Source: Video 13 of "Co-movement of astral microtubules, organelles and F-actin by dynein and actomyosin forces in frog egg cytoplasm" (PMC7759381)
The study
The authors use interphase Xenopus laevis egg extract, a cell-free cytoplasm, in thin chambers (about 20 µm deep) between coverslips. Asters (radial microtubule arrays) grow from artificial microtubule organizing centers (MTOCs), which are 2.8 µm beads carrying an activating anti-Aurora kinase A antibody. They film microtubules, organelles, F-actin and cytosol to ask how these move relative to one another.

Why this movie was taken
It follows a cytosol marker alongside organelles around an aster, as part of asking whether crowding affects organelle movement. Three panels show the same field. Left, cyan: EB1-GFP, marking growing microtubule plus ends. Middle, red: 10 kDa dextran labelled with Alexa Fluor 568, used to infer the relative concentration of cytosol. Right, grey: differential interference contrast (DIC), used to see organelles. The printed clock runs from 11.7 to 44.4 min; in the paper, time counts from warming to 20°C and the start of aster growth. Scale bar 100 µm. Whether F-actin was intact or fragmented is not stated for this movie.

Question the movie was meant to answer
How is the dextran distributed in and around the aster over time, and how does this compare with the organelles seen in DIC?

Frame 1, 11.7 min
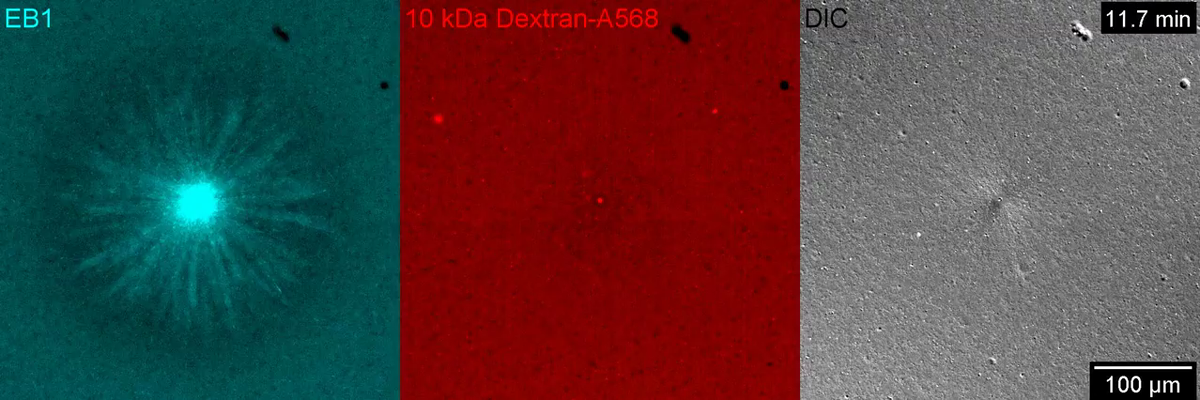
This is undiluted interphase frog egg cytoplasm with no cell boundary, holding tubulin, motors, ER, mitochondria, yolk and other organelles in cytosol. The anti-Aurora A bead acts as an artificial centrosome: it nucleates microtubules with plus ends pointing outward, and in these large asters new microtubules are also thought to nucleate away from the centre (PMC5207775). Dynein on organelles can carry them inward, toward minus ends. If organelles pack around the MTOC, they should take up volume and exclude cytosol, which the small, soluble 10 kDa dextran would report as a dip. The experiment tests whether such crowding develops and how it maps onto the organelles.

By 11.7 min the aster is well established. EB1 comets and bundled rays reach roughly 110–135 µm from the bead, and the EB1 signal is saturated at the core, where growing plus ends are probably densest. A dimmer EB1 band just beyond the rays, about 140 µm out, probably reflects soluble EB1 drawn onto the aster. Dextran is still almost uniform, with only a faint dip (under 10%) around the MTOC; the bright point there is probably the bead. In DIC, fine radial texture surrounds the bead, suggesting that organelles near the centre have begun to align along microtubules or gather there. Cytosol exclusion is therefore slight at this stage, and one frame cannot show direction of movement.

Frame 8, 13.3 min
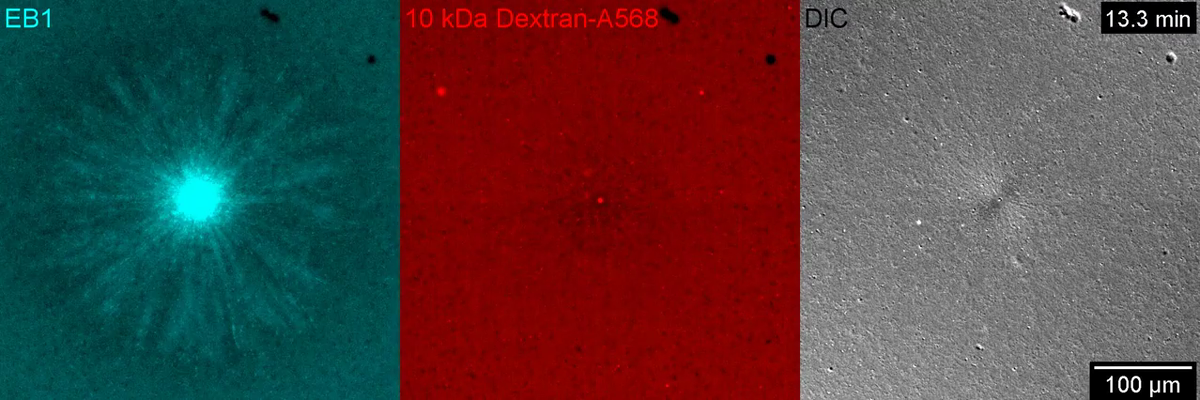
The aster keeps growing outward as its microtubule plus ends advance into fresh cytoplasm. The front moves roughly 35 µm in 1.6 min, about 20 µm/min, matching the 20 µm/min reported for such asters (PMC5207775). The rays fan out and overlap more instead of thinning, which fits new microtubules nucleating away from the bead, though this movie does not show those nucleation events. The dim EB1 band moves outward ahead of the front, as expected if growing ends draw down soluble EB1.

Organelles inside the aster are already moving toward the MTOC. All the cytoplasm slips past the bead in one direction at about 6 µm/min, but once that shared drift is removed, DIC granules 60–110 µm from the bead converge at roughly 3–5 µm/min, while those beyond the front show no inward motion. That is the direction dynein would carry them, although the motor is not labelled.

Cytosol is more clearly displaced at the centre: the dextran dip deepens slightly, to about 12%, within about 50 µm of the bead and somewhat lopsidedly, while dextran across the outer aster stays nearly uniform. Microtubules alone therefore do not visibly exclude it. The dip overlaps the radially textured zone in DIC, so arriving organelles are the likely cause.

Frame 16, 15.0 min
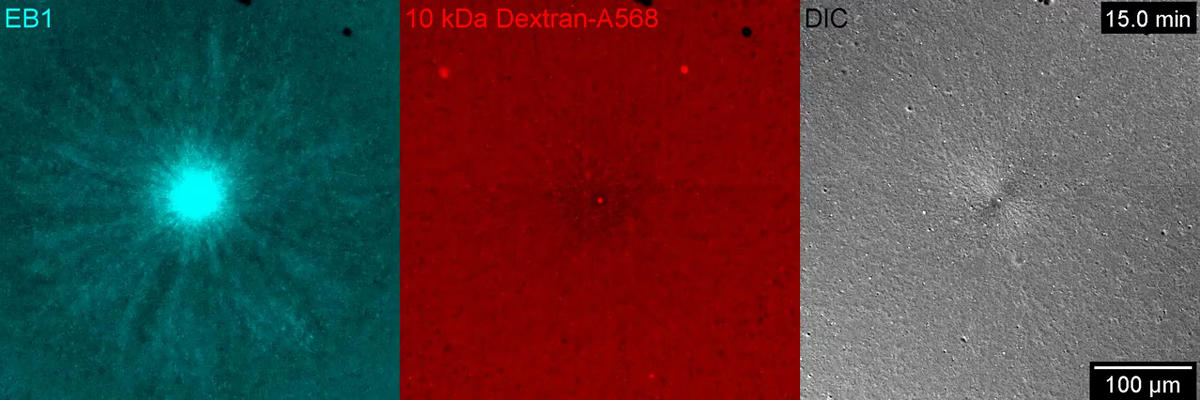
Organelles now move inward across almost the whole aster, with motion starting where the plus-end front arrives. DIC granules from 60 to 140 µm converge on the bead at roughly 3.5–4 µm/min, and those beyond 150 µm, not moving inward before the front reached them, now do so at least as fast. Fresh plus-end-out tracks reaching resting organelles would explain this, with dynein probably pulling toward the minus ends. Shared drift past the bead is weaker, about 3 µm/min, and does not hide the convergence.

The aster is still expanding at a nearly steady pace, its plus ends advancing about another 30 µm so that faint rays come close to the edges of the field. EB1 comets still speckle the outer aster between the rays, as expected if nucleation away from the bead keeps filling the widening gaps. The saturated EB1 core also widens, so growing ends probably continue to build up near the MTOC.

Cytosol exclusion stays centred on the bead: the dextran dip is more even and slightly deeper, about 18%, although the aster has grown far beyond it. The dip is grainy with small dark spots, probably individual organelles that exclude dextran, and DIC shows stronger radial texture in the same region. This favours local organelle packing over microtubule density as the cause.

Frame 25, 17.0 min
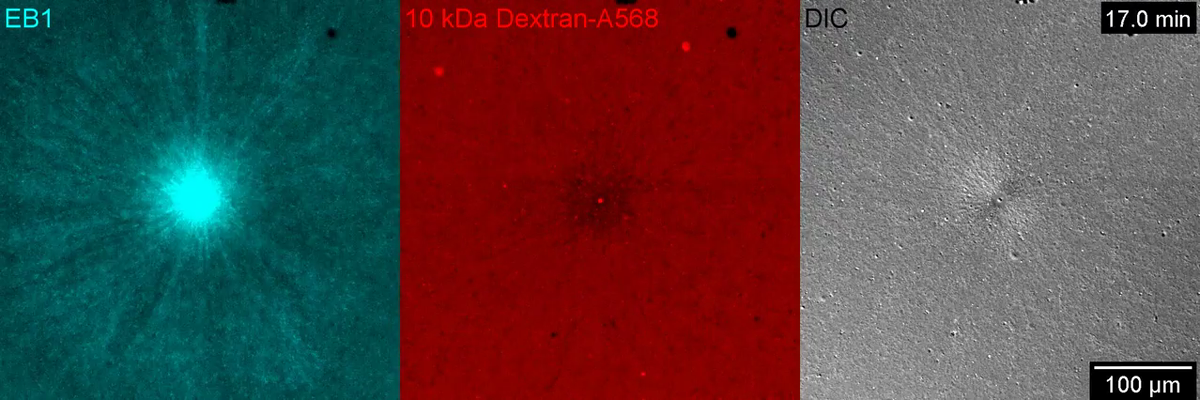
Organelles stream inward from all sides and the centre of the aster keeps filling, while the array as a whole outgrows the field. DIC granules from 60 µm out to the field edge move toward the bead at about 3.5–4 µm/min, and shared drift has almost stopped, so this is true convergence. The granules move more slowly closer in, falling to about 1 µm/min within 40 µm, as expected if arriving organelles meet others already packed there.

Dextran falls visibly further around the bead, to about a quarter below its surroundings, and the dip is now a more solid patch with a ragged radial edge, only about 40 µm in radius. DIC shows coarser granules in the same zone, so organelles are probably packing more tightly as cytosol is displaced.

EB1 comets now speckle nearly the whole field, so growing plus ends populate the outer aster even where rays are faint. The saturated core no longer clearly widens, although saturation could hide further increases there. The dextran dip deepens anyway, which fits continuing organelle delivery, probably by dynein.

A few large bodies do not follow this stream: one bright dextran spot moves about 20 µm outward. Such aggregates may lie outside the moving layer or ride local flow, so they do not represent the organelles.

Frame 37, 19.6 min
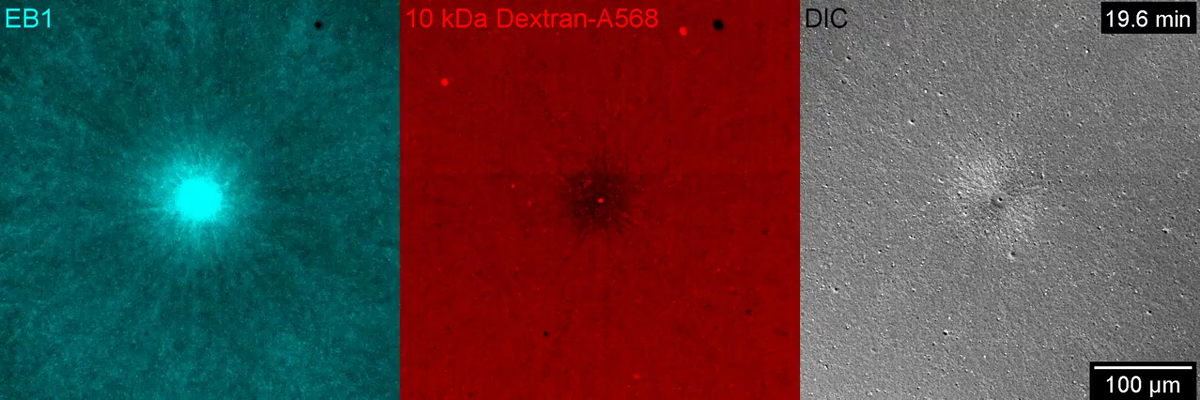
Cytosol exclusion and plus-end growth are now diverging at the aster centre, while organelles keep streaming in. DIC granules between 60 and 110 µm move toward the bead at about 4 µm/min, and those farther out at 2.5–3 µm/min. This inflow, probably driven by dynein, supplies the material that displaces cytosol: the dextran dip deepens from about a quarter to about 40% below its surroundings and becomes more compact, within about 40 µm of the bead.

The saturated EB1 core meanwhile stops growing and becomes rounder and somewhat smaller. Fewer growing ends near the MTOC could explain this, as could inward compaction of the core; EB1 does not report total microtubule polymer. Either way, the deepening dip does not simply follow plus-end growth. DIC granules become coarser and more distinct in the same zone, supporting organelle packing.

Farther out, the broad rays blend into a more even field of EB1 comets, as expected inside a filled aster whose front has passed. Dextran there remains nearly uniform apart from faint radial streaks.

Large bodies are less consistent than the organelles: one bright dextran spot moves roughly 12 µm toward the bead, while another moves a similar distance outward.

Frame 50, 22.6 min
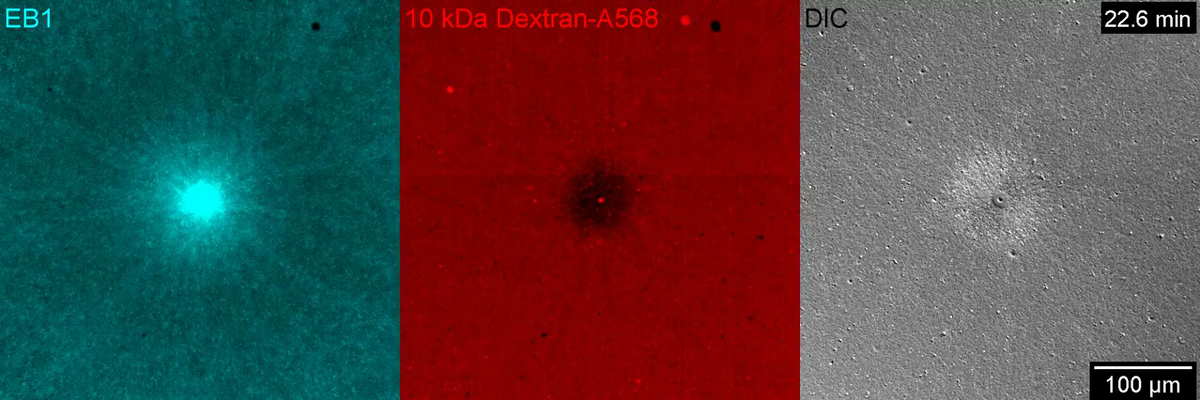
The aster centre is consolidating as arriving organelles pile up against it: it excludes more cytosol while its zone of densest microtubule growth contracts. DIC granules between 60 and 110 µm still move inward at 3–3.5 µm/min, but at 40–60 µm they have slowed to about 1 µm/min and inside 40 µm they barely move. They therefore stall at the margin of the dense region, as crowding would predict, although weaker pulling near the centre could do the same.

The dextran dip darkens gradually, to nearly 60% below its surroundings, in a rounder, sharper-edged disc about 35 µm in radius, and the faint radial streaks around it fade. Organelles probably keep arriving by dynein and packing more tightly, pushing cytosol out. DIC granules now form a more complete ring around the bead, reaching about 50–60 µm. Organelle-rich texture thus extends past the darkest dextran, so exclusion is probably strongest where packing is tightest.

The saturated EB1 core shrinks from roughly 55 to 45–50 µm across, and the rays blend further into a comet-speckled field. Fewer growing ends near the MTOC would explain this, but bleaching or organelles displacing soluble EB1 could contribute. Exclusion still rises as EB1 falls, so growing ends are not its direct cause.

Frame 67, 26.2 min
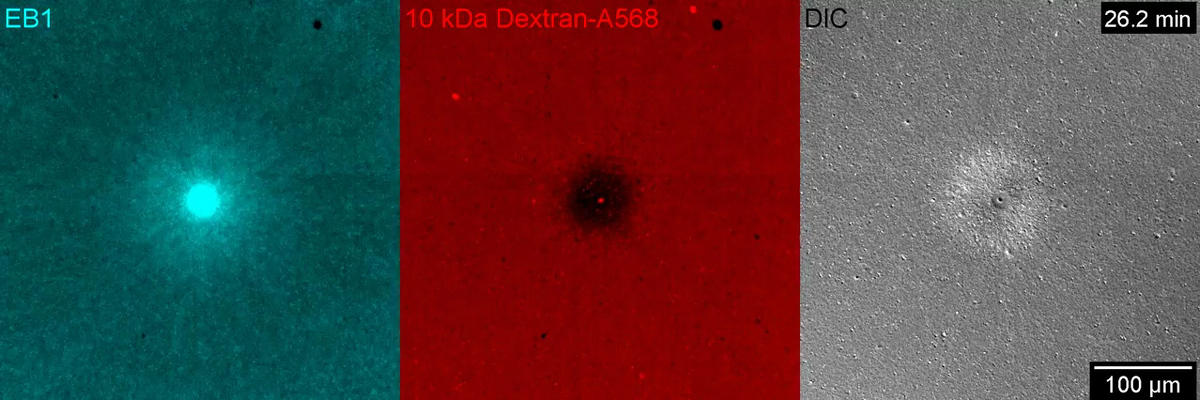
The aster centre is becoming a compact, organelle-packed body while plus-end growth declines around it. Organelles still arrive, but more slowly: DIC granules at 60–110 µm move inward at about 2–3 µm/min, and motion has essentially stopped inside 50 µm. The place where they stall is moving outward, as it would if each arrival came to rest against those already packed. Dynein remains the likely driver, though the movie does not label it.

Dextran falls further, to about a quarter of its outside level, and the dip becomes more uniformly dark, but stays about 35 µm in radius, so the centre probably loses cytosol by tighter packing, with little spread of the excluded zone. DIC granules now form a nearly complete ring reaching about 55–60 µm, its outer part still lying where dextran falls only partly.

The saturated EB1 core shrinks gradually from about 45–50 to nearly 40 µm across and becomes rounder. The distant comet field also dims a little and the last long rays fade, leaving a broad halo around the core. Fewer growing ends could explain this; bleaching could too, especially for field-wide dimming, so it does not show that microtubules are lost.

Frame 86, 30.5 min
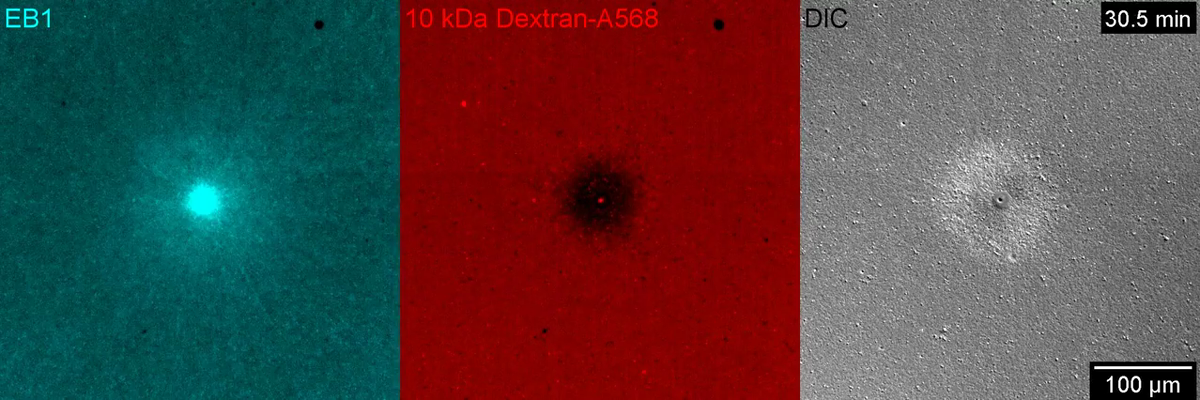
The aster centre is nearing its greatest packing, and organelles now add at its edge more than they tighten its middle. The inflow continues but weakens: DIC granules beyond about 80 µm move inward at roughly 1.5–2 µm/min, slow below 1 µm/min at 60–80 µm, and within 60 µm are still or creep outward by a few tenths of a micrometre per minute. New arrivals, probably carried by dynein, are thus stopping behind organelles already packed around the MTOC.

The dextran dip darkens only slightly more, to about a fifth of the outside level, and its grainy fringe creeps outward by a few micrometres. The DIC granule zone likewise widens gradually, to just over 60 µm in radius. The dip is now so dark that further cytosol loss may not show.

The saturated EB1 core shrinks only slightly, to about 35 µm across, with short radial streaks at its rim. Plus ends therefore still grow from or near the MTOC inside the crowded zone. The halo just outside the core dims a little while EB1 far out stays constant, so fewer growing ends or displaced soluble EB1 explain it better than bleaching.

One bright dextran spot moves about 12 µm inward with the surrounding organelles.

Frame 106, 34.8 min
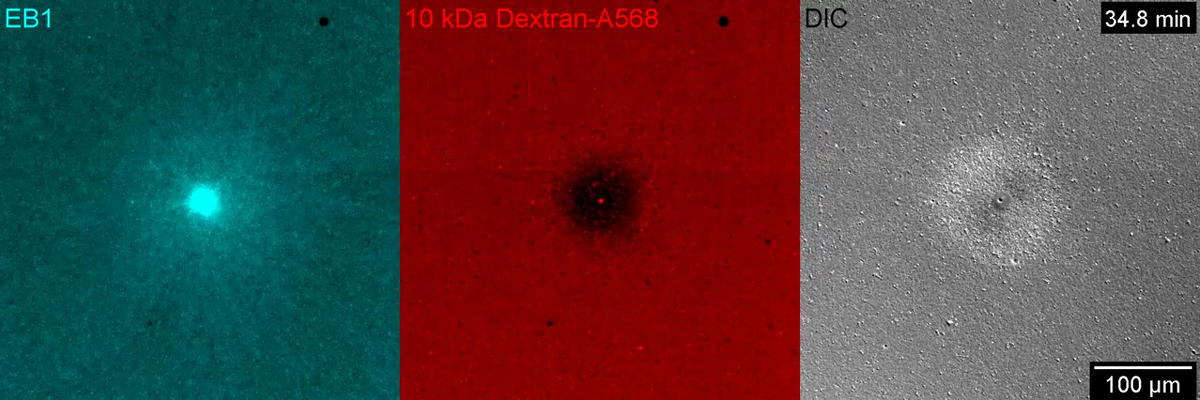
The packed centre passes its peak, and its balance turns from filling to slow spreading. Organelle inflow is dying away: DIC granules beyond 80 µm move inward at only about 0.5–1 µm/min, and at 60–80 µm they hardly move. Inside 60 µm, packed granules now drift outward from the bead on all sides at about 0.5 µm/min. Less dynein pulling or fewer loose organelles left nearby could weaken delivery, and compressed material could then begin to push back.

Dextran stays near its lowest level in the middle, about a fifth of that outside, while the dark disc widens by a couple of micrometres and its grainy fringe moves out with it. The DIC granule zone spreads more clearly, from just over 60 to about 70 µm in radius. Dextran in the surrounding cytoplasm keeps its level. Small bright dextran specks in the disc are slightly clearer, probably trapped aggregates or pockets of cytosol.

The saturated EB1 core stays near 35 µm across with short spikes at its rim, so microtubules still grow within the crowded zone.

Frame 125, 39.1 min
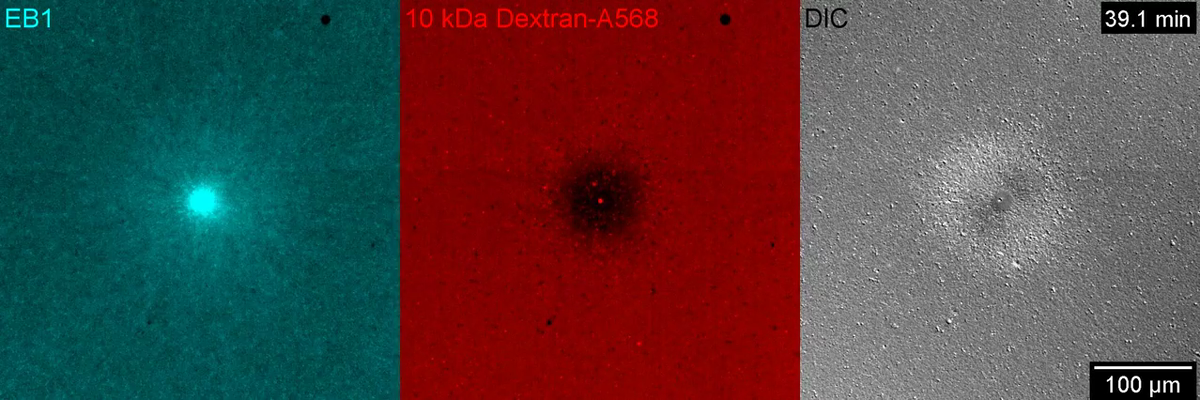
The packed centre is now slowly expanding, and organelle delivery has essentially ended. DIC granules beyond 80 µm no longer move inward on average, while those within 80 µm move outward on all sides at about 0.4–0.6 µm/min. The granule zone accordingly widens from about 70 to 80 µm in radius. Because no inflow feeds its edge, spreading of material already there explains this better than further addition; weaker dynein pulling or elastic relaxation are possible causes.

Cytosol begins to return to the middle: dextran there rises from about a fifth to a quarter of its outside level, while the grainy fringe of the dip reaches several micrometres farther out. The lightening is gradual and starts before a late focus shift, visible in DIC at the bead, so focus alone is an unlikely cause. A smooth, granule-free patch around the bead also becomes plain in DIC, about 10 µm in radius, and dextran is lowest there.

The saturated EB1 core shrinks slightly, to a little over 30 µm across, with fine radial streaks around it. Plus ends probably still grow outward from or near the MTOC, so microtubules persist while the organelles spread.

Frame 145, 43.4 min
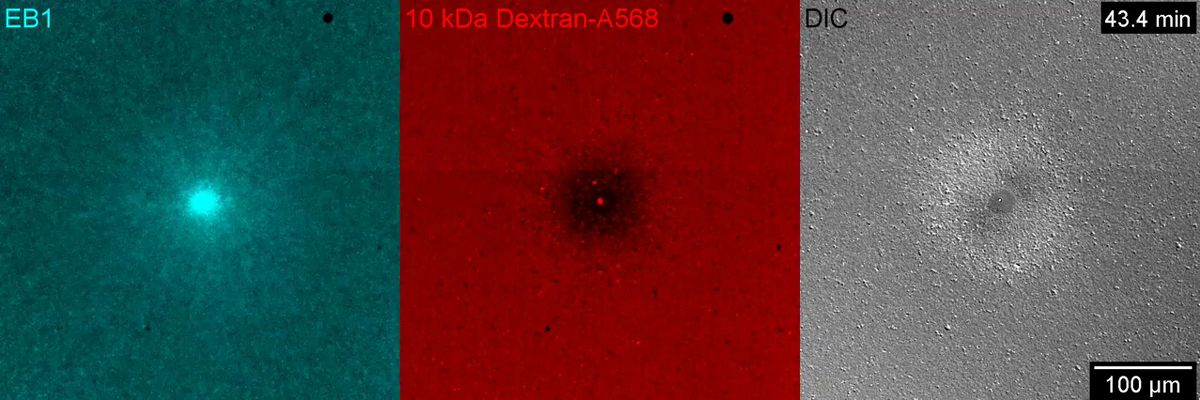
The packed aster centre continues to loosen, with no further concentration. DIC granules 40–80 µm from the bead move outward at about 0.8–0.9 µm/min, faster than before, and the motion fades to a few tenths of a micrometre per minute farther out. It is radial on all sides, as expansion of a compressed mass would be. The granule zone spreads from about 80 to nearly 90 µm in radius. Packing may be relaxing because inward dynein pulling has weakened, though elastic recoil or other slow changes in this ageing extract are also possible.

Cytosol redistributes accordingly. The middle of the dextran dip lightens to about 30% of the outside level, its border becomes softer and grainier, and exclusion increases slightly at 30–60 µm, while dextran outside stays constant. The excluding material thus moves outward more than it disappears. Continuing focus drift, suggested by the brighter bead, could add to the blur.

The smooth patch around the bead widens to about 12 µm in radius. The saturated EB1 core holds near 30 µm across with fine streaks at its rim, so plus ends still grow near the MTOC and the array has not collapsed.

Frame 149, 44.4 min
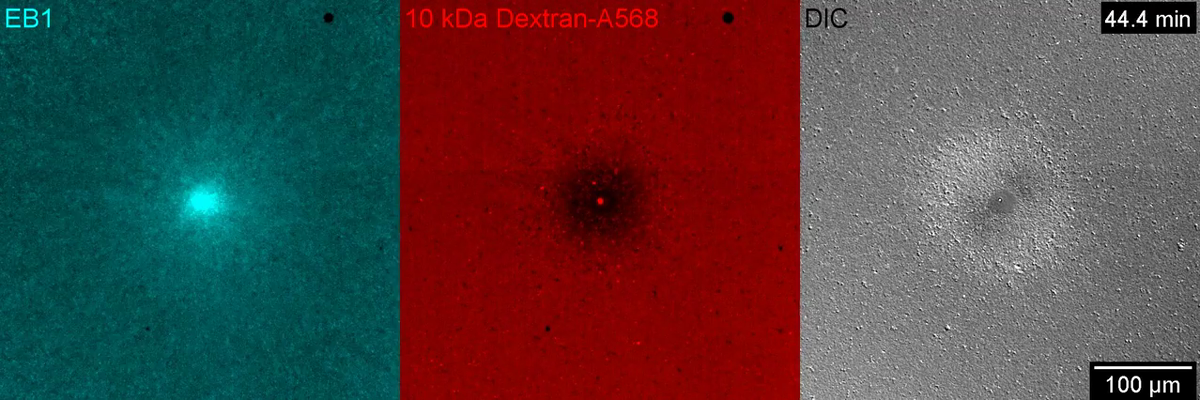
The aster centre changes little over this last minute: organelles stay packed around the MTOC and cytosol stays displaced. DIC granules within 80 µm still creep outward by well under 1 µm, so the slow expansion persists, but a minute is too short for the dextran dip or the granule zone, now nearly 90 µm in radius, to change visibly. There is no return of inward organelle motion.

The saturated EB1 core stays near 30 µm across, with comets shifting around it, so this static-looking mass still contains growing plus ends.

Over the movie, organelles first converged on the MTOC behind the advancing aster front, piled up there as cytosol fell, and after about 30 min began to spread slowly. Cytosol falls mainly where organelles pack most tightly, while the comet-filled outer aster keeps nearly uniform dextran. This fits organelles, more than microtubules, displacing cytosol. Inward organelle motion is visible here, but that dynein drives it remains an inference. Saturation limits exact comparison of EB1 near the bead.

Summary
The bead acts as an artificial centrosome. Microtubules grow from it, plus ends outward, and new ones probably nucleate away from it, keeping the outer array filled. Organelles converge on the bead, probably by dynein, and displace cytosol where they pack.

At 11.7 min the aster spans roughly 110–135 µm in radius, with almost uniform dextran. Its front advances at about 20 µm/min, and EB1 comets fill nearly the whole field by 17.0 min. DIC organelles start moving inward as the front reaches them, at about 3–5 µm/min until about 20 min, slowing to 1–2 µm/min beyond 75 µm by 30 min and to about zero by 37 min. Dextran falls around the bead, to about a quarter of its outside level by 26.2 min, in a dark disc about 35 µm in radius inside a nearly complete ring of DIC granules. The saturated EB1 core widens to about 60 µm, then shrinks to about 40 µm by 26.2 min and 30 µm by the end.

After about 30 min the packed organelles reverse and creep outward at 0.5–1 µm/min. The granule zone widens from about 60 to 90 µm in radius. Dextran in the middle is lowest, about a fifth, near 30–35 min, then recovers to about 30% while the dip's fringe spreads.

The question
Dextran starts nearly uniform and becomes depleted around the MTOC, while staying nearly uniform across the comet-filled outer aster. The organelle-rich DIC zone develops at the same place but reaches farther out, with little dextran loss at its edge. Crowding therefore appears graded and strongest near the centre.

The movie answers the distribution question clearly: compare 11.7, 17.0, 26.2, 34.8 and 44.4 min. It supports organelle packing as the cause: exclusion deepens between 17.0 and 26.2 min as organelles arrive and the EB1 core shrinks, and the middle lightens later as they spread outward. EB1 does not report total polymer, however. In a companion movie with F-actin fragmented, ER and mitochondria pile up around the bead, and far less so when dynein is also inhibited; dextran was not imaged there. On crowding and movement, organelles slow at the edge of the packed zone, and that edge moves outward as the pile grows, which fits jamming. Inflow later fades at every distance too, so weaker pulling or a shrinking supply could also contribute.

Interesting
1. *A smooth core inside the packed organelles.* From about 33 min a granule-free DIC patch grows around the bead, from roughly 7 to 12 µm in radius, and dextran is lowest there. Dense microtubules or fine membrane may fill it while larger organelles stop outside. Confidence is moderate that it is real, because it grows gradually, but low on its content, since focus drifted. Z-stacks with tubulin, ER, mitochondrial and acidic-organelle dyes would test it.

2. *Packed organelles spread while microtubules persist.* Outward creep follows the end of inflow, on all sides of the bead. Falling dynein activity, elastic recoil or outward plus-end transport could drive it. I am fairly sure of the motion, unsure of the cause. Adding a dynein inhibitor at about 25 min should bring it on early if dynein holds the pile together.

3. *Central plus-end growth declines as packing increases.* Crowding might limit tubulin or EB1 access, or nucleation at the bead might fall. I am fairly sure the EB1 core shrinks; after 26 min distant EB1 stays constant, so bleaching is an unlikely cause then, unless the display was corrected for it. Labelled tubulin, comet tracking, and dynein inhibition to prevent packing would separate these.

4. *A dim EB1 band travels ahead of the aster.* It lies about 140 µm out at 11.7 min and about 170 µm out at 13.3 min, so uneven illumination cannot explain it. Growing ends probably deplete soluble EB1 locally faster than diffusion restores it. Confidence is moderate. An inert GFP control and different EB1 concentrations would test it.

5. *F-actin state.* The broad rays and heavy organelle pile resemble companion movies with F-actin fragmented more than the intact control, so F-actin was probably fragmented here. Imaging F-actin in the same preparation would settle it.

